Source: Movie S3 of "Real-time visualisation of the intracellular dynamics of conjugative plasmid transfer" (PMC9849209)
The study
The authors use live-cell microscopy to follow transfer of the F plasmid from donor to recipient Escherichia coli K12 cells, including when plasmid-encoded proteins are made. Donors and recipients are mixed and filmed at 37 °C in a microfluidic chamber.

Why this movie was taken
It follows SsbF, a single-strand-binding protein encoded in the leading region of the plasmid (the part transferred first). Donors carry an F plasmid with ssbF fused to sfgfp (green) and do not make mCh-ParB. Recipients make mCh-ParB (red), which is diffuse before transfer; it gathers into a focus on the parS site of the plasmid once the plasmid is double-stranded in the cell. Recipients that have acquired the plasmid are called transconjugants. Panels, left to right: phase contrast with red and green; red with green; red alone (ParB-mCh); green alone (SsbF-sfGFP). A clock in minutes is printed at left, running from 0 to 60 min over 13 frames. The length of the scale bar is not given here.

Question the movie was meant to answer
In which cells does SsbF-sfGFP appear, and how do its level and distribution inside the cell change over time relative to the mCh-ParB signal?

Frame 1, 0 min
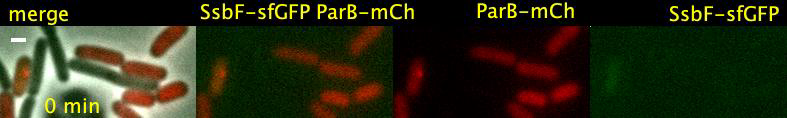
Two populations of E. coli are set up to exchange an F plasmid. In F conjugation generally, the relaxase TraI nicks the plasmid at oriT and one strand passes through the type IV secretion system, leading region first. The recipient then synthesises the complementary strand. SsbF is encoded in that leading region, and other work suggests that single-stranded promoters such as Frpo can drive leading genes before the plasmid becomes double-stranded. The two reporters therefore order events: SsbF-sfGFP reports production of the leading-region protein, and an mCh-ParB focus reports double-stranded parS.

At 0 min most recipients hold diffuse mCh-ParB and no detectable SsbF-sfGFP, so they show no sign of a double-stranded plasmid, though a strand just entering would be invisible here. The donors, unlabelled by mCherry and lying against several recipients, also lack SsbF-sfGFP above background even though they carry the fusion gene, which suggests that ssbF is nearly silent in established plasmid hosts. The exception is one recipient near a group of donors, which has a bright mCh-ParB focus and faint, cell-wide SsbF-sfGFP. It is already a transconjugant, and its transfer began before filming. Whether its SsbF is rising or fading cannot be told from one frame. The untouched recipients offer the chance to see the order from the start.

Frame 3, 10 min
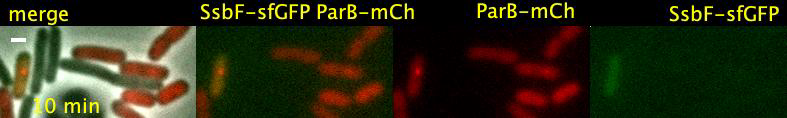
The transconjugant is still accumulating SsbF, which settles the open question from the start: its SsbF-sfGFP is rising, brighter at 5 min and again at 10 min, and nearly doubles in total while the cell lengthens by about a fifth, so synthesis outpaces dilution by growth. Because its mCh-ParB focus was already present, this plasmid carried double-stranded parS before most of the visible SsbF appeared; another movie of the study that appears to follow the same cell from earlier shows the focus one frame before any SsbF. That need not mean the gene switched on late. An early burst of transcription from the entering strand could still be yielding protein as mRNA is translated and sfGFP matures; continued transcription from the duplex, or a further transfer, would look the same.

SsbF-sfGFP fills the cytoplasm without gathering at the ParB focus, so most of it is probably not held on plasmid DNA. The single focus persists, with no sign yet of separated plasmid copies.

By 10 min a second recipient, pressed against a donor, gathers mCh-ParB into a dim focus while its SsbF is still at background, so it is probably a new transconjugant whose plasmid has just become double-stranded. Donors and the remaining recipients show neither signal.

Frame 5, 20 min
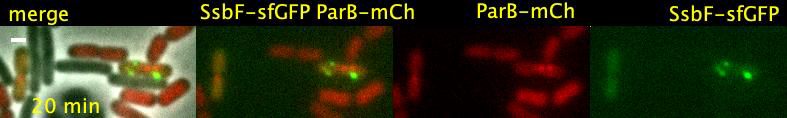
The second recipient is confirmed as a transconjugant. Its mCh-ParB focus, dim at 10 min, is clear at 15 min, when faint, cell-wide SsbF-sfGFP first appears. Visible SsbF thus lags double-stranded parS by about one frame, but sfGFP maturation and five-minute sampling leave open when ssbF was first transcribed.

By 20 min SsbF has gathered into several bright foci, the brightest at the boundary with the donor, and in the same five minutes the mCh-ParB signal resolves into two foci. The SsbF foci lie apart from both. SsbF is probably coating single-stranded DNA. A further strand entering a cell already stocked with SsbF would suit the focus beside the donor, since host Ssb marks F entry points in other work (PMC10085688); single strands exposed as the first plasmid replicates would suit the paired ParB foci. Aggregation could look similar.

The first transconjugant held more SsbF than the second did at 15 min, yet its SsbF stays diffuse, so the level alone does not make foci. Its total SsbF levels off after 15 min, and its single ParB focus lies near the division site as the cell begins to constrict. Donors show no SsbF, even as the long central one separates into two cells.

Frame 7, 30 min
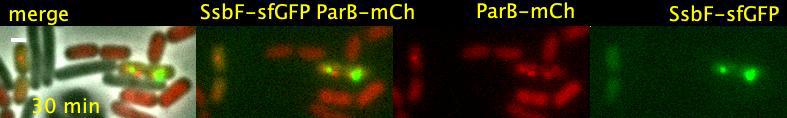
The second transconjugant is still making SsbF and redistributing it. The scattered foci near one end blur into a hazier patch at 25 min and re-form as one compact focus by 30 min, while the bright focus beside the donor persists and grows. SsbF therefore appears to exchange between sites, as expected if single strands are exposed and then converted to duplex, though clusters moving out of focus could contribute. The cell has at least three mCh-ParB foci by 25 min, and the SsbF clusters lie beside them, so it probably carries more double-stranded plasmids. Repeated transfer from the adjoining donor before entry exclusion is established, or plasmid replication, would explain both signals. SsbF aggregation remains possible for the large cluster.

The first transconjugant divides, and both daughters inherit diffuse SsbF whose combined amount no longer rises. The plasmid itself seems to go to only one of them: from 25 min the upper daughter carries the mCh-ParB focus, while the lower has diffuse mCh-ParB like a cell without plasmid. It may have received protein without plasmid, although a focus out of plane would be missed. Donors and other recipients still show no SsbF.

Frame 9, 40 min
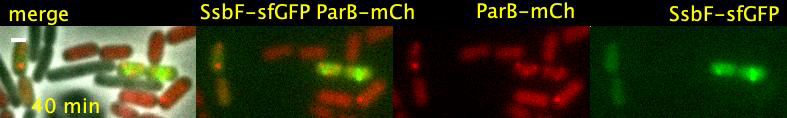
SsbF now behaves as a reversible pool. In the upper daughter of the first transconjugant, almost all SsbF-sfGFP collapses at 35 min into one compact focus on the side facing a donor, leaving little in the cytoplasm, then fills the cell again by 40 min. In that same 35 min frame its mCh-ParB shows two clear foci, one on either side of the SsbF, where one dominated before. The opposite happens in the second transconjugant: its large clusters disperse through both halves by 35 min, and a bright patch re-forms in one half by 40 min. Such fast dissolution argues against stable aggregates. SsbF probably loads onto a newly exposed single strand and is released when that strand becomes duplex. In the upper daughter, that strand could have come from re-transfer by the neighbouring donor or from replication that duplicated the plasmid; the coincidence with ParB duplication fits either.

The lower daughter keeps diffuse SsbF that never clusters and still has no ParB focus, as expected if no plasmid is present.

At 40 min a third recipient shows a new mCh-ParB focus near one pole. Its SsbF-sfGFP is at most barely above the glow of its bright neighbour, so it is probably a fresh transconjugant whose fusion is still scarce or immature.

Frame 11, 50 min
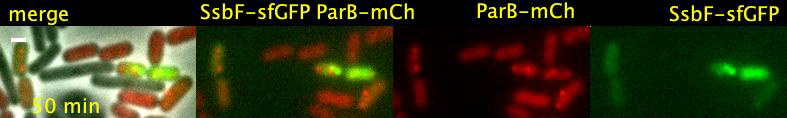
The third recipient is confirmed as a transconjugant. Its mCh-ParB focus was clear at 40 min, when SsbF was at most barely visible; SsbF-sfGFP is plain through the cell at 45 min and strengthens by 50 min. Detectable SsbF again comes with or just after double-stranded parS, but sfGFP must be translated and mature first, so transcription from the entering single strand remains possible. By 50 min the cell has two mCh-ParB foci, so its plasmid has been replicated or a second has arrived, while SsbF is still mostly diffuse.

In the second transconjugant, the halves are now nearly or fully separate and behave differently. The bright patch in one has dissolved into an even, strong cytoplasmic signal that is still rising. The other re-forms SsbF clusters, over a ParB focus at 45 min and beside one at 50 min, suggesting that single-stranded DNA is still being exposed close to duplex plasmid.

The first transconjugant's daughters now diverge. The upper shows three mCh-ParB foci, consistent with several plasmid copies, and its diffuse SsbF total has risen by about half since 30 min, so it is making more. The lower has no ParB focus and a roughly constant total that thins as it grows. Only the daughter with visible plasmid therefore appears to sustain synthesis. Donors, even those touching transconjugants, still show no SsbF.

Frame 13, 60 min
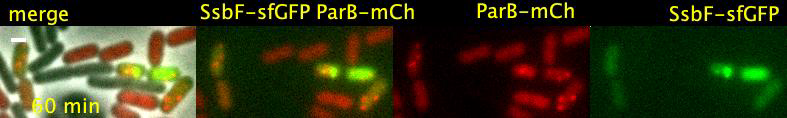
The third transconjugant now goes through the SsbF cycle. At 55 min much of its SsbF-sfGFP gathers into a compact focus at one pole, close to but not on its bright ParB focus, and the cytoplasm dims without emptying. By 60 min SsbF fills the cell again, clearly brighter than at 50 min, and three mCh-ParB foci are present. Single-strand loading followed by release fits this well. Its source does not follow from the order, because a second ParB focus was already visible at 50 min, before the SsbF focus: replication of the resident plasmid and a further transfer both fit. The higher SsbF after the focus suggests a new burst of expression, as a newly entered leading strand could give, though maturation of earlier protein may contribute.

The clustering half of the second transconjugant likewise gathers SsbF into one large focus at 55 min, next to and partly over ParB signal, then partly disperses it, while its sister keeps strong, diffuse SsbF. In the first transconjugant's line, the upper daughter holds its SsbF level as it carries several ParB foci; the lower, with no ParB focus, has fallen by about a quarter in concentration since 25 min at nearly constant total, as expected for inherited protein being diluted. Donors still show no SsbF, so visible accumulation remained confined to transconjugants and their progeny.

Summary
F plasmid enters a recipient as single-stranded DNA, leading region first, and becomes double-stranded there. Other work suggests that single-stranded Frpo promoters can express leading genes such as ssbF before this conversion (PMC8406263). Three recipients became transconjugants. The first already had an mCh-ParB focus and faint SsbF-sfGFP at 0 min; its SsbF rose until about 15 min, and division by 25–30 min passed diffuse protein to both daughters but a visible plasmid focus to only one. That daughter condensed its SsbF at 35 min as its ParB focus duplicated, then made more; the other's protein thinned with growth. The second, touching a donor, showed a dim ParB focus at 10 min, faint SsbF at 15 min, and SsbF foci with two ParB foci by 20 min. By 50 min one of its halves held strong, diffuse SsbF while the other still formed clusters. The third gained a ParB focus at 40 min and clear SsbF at 45 min; its SsbF partly condensed at 55 min and refilled the cytoplasm, brighter, by 60 min. SsbF probably gathers on exposed single strands and is released as they become duplex. Donors showed no SsbF above background.

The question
The movie answers where SsbF appears clearly: in transconjugants and their progeny, while donors and unconverted recipients stay at background (0, 20, 50 and 60 min). It answers the time course partly. SsbF first appears diffuse, in cells that already have or are just gaining a ParB focus: the second transconjugant has the focus at 10 min and SsbF at 15 min, and the third has the focus at 40 min with SsbF barely visible until 45 min. Another movie of the study that appears to follow the first transconjugant from earlier shows the same lag of one frame. SsbF then alternates between diffuse and clustered states (20–60 min). The first clusters lie apart from ParB foci (20 min), later ones beside or over them (30, 45, 55 min). Clusters arise around the time ParB foci multiply: in the same interval at 20 and 35 min, and one frame after a second focus in the third cell (50–55 min). sfGFP maturation and five-minute sampling hide when ssbF is switched on, so early expression from single-stranded DNA is neither shown nor excluded.

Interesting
First, SsbF condenses and disperses within about five minutes in three lineages (35–40 and 55–60 min). Repeated strand entry into cells already stocked with SsbF is one reading: the foci at 20 and 35 min face a donor, host Ssb marks F entry points in other work (PMC10085688), and exclusion by TraS and TraT (PMC11733297) may not yet be complete. Single strands exposed by plasmid replication are the other, and fit the ParB duplications as well. I am moderately confident of the binding and undecided on the source. Labelling host Ssb, imaging every 30 seconds, and blocking transfer after the first ParB focus would test this.

Second, sister cells of the first lineage make a natural comparison. The daughter with ParB foci gains about half again as much SsbF between 30 and 45 min, after its SsbF focus. The sister has no clear ParB focus from 25 to 60 min, and its total SsbF stays nearly flat while its concentration falls by about a quarter. It probably inherited stable protein without plasmid, since division soon after acquisition can precede copying and partition. Confidence is moderate, because a focus may lie out of plane. Z-stacks and following its descendants under plasmid selection would tell.

Third, the second transconjugant's SsbF far exceeds the first's. More plasmid entries could give more bursts of expression, as the rise after the foci at 35 and 55 min hints, but more plasmid copies could too. Comparing SsbF peaks with ParB focus number across many cells, with and without entry exclusion, would test it.

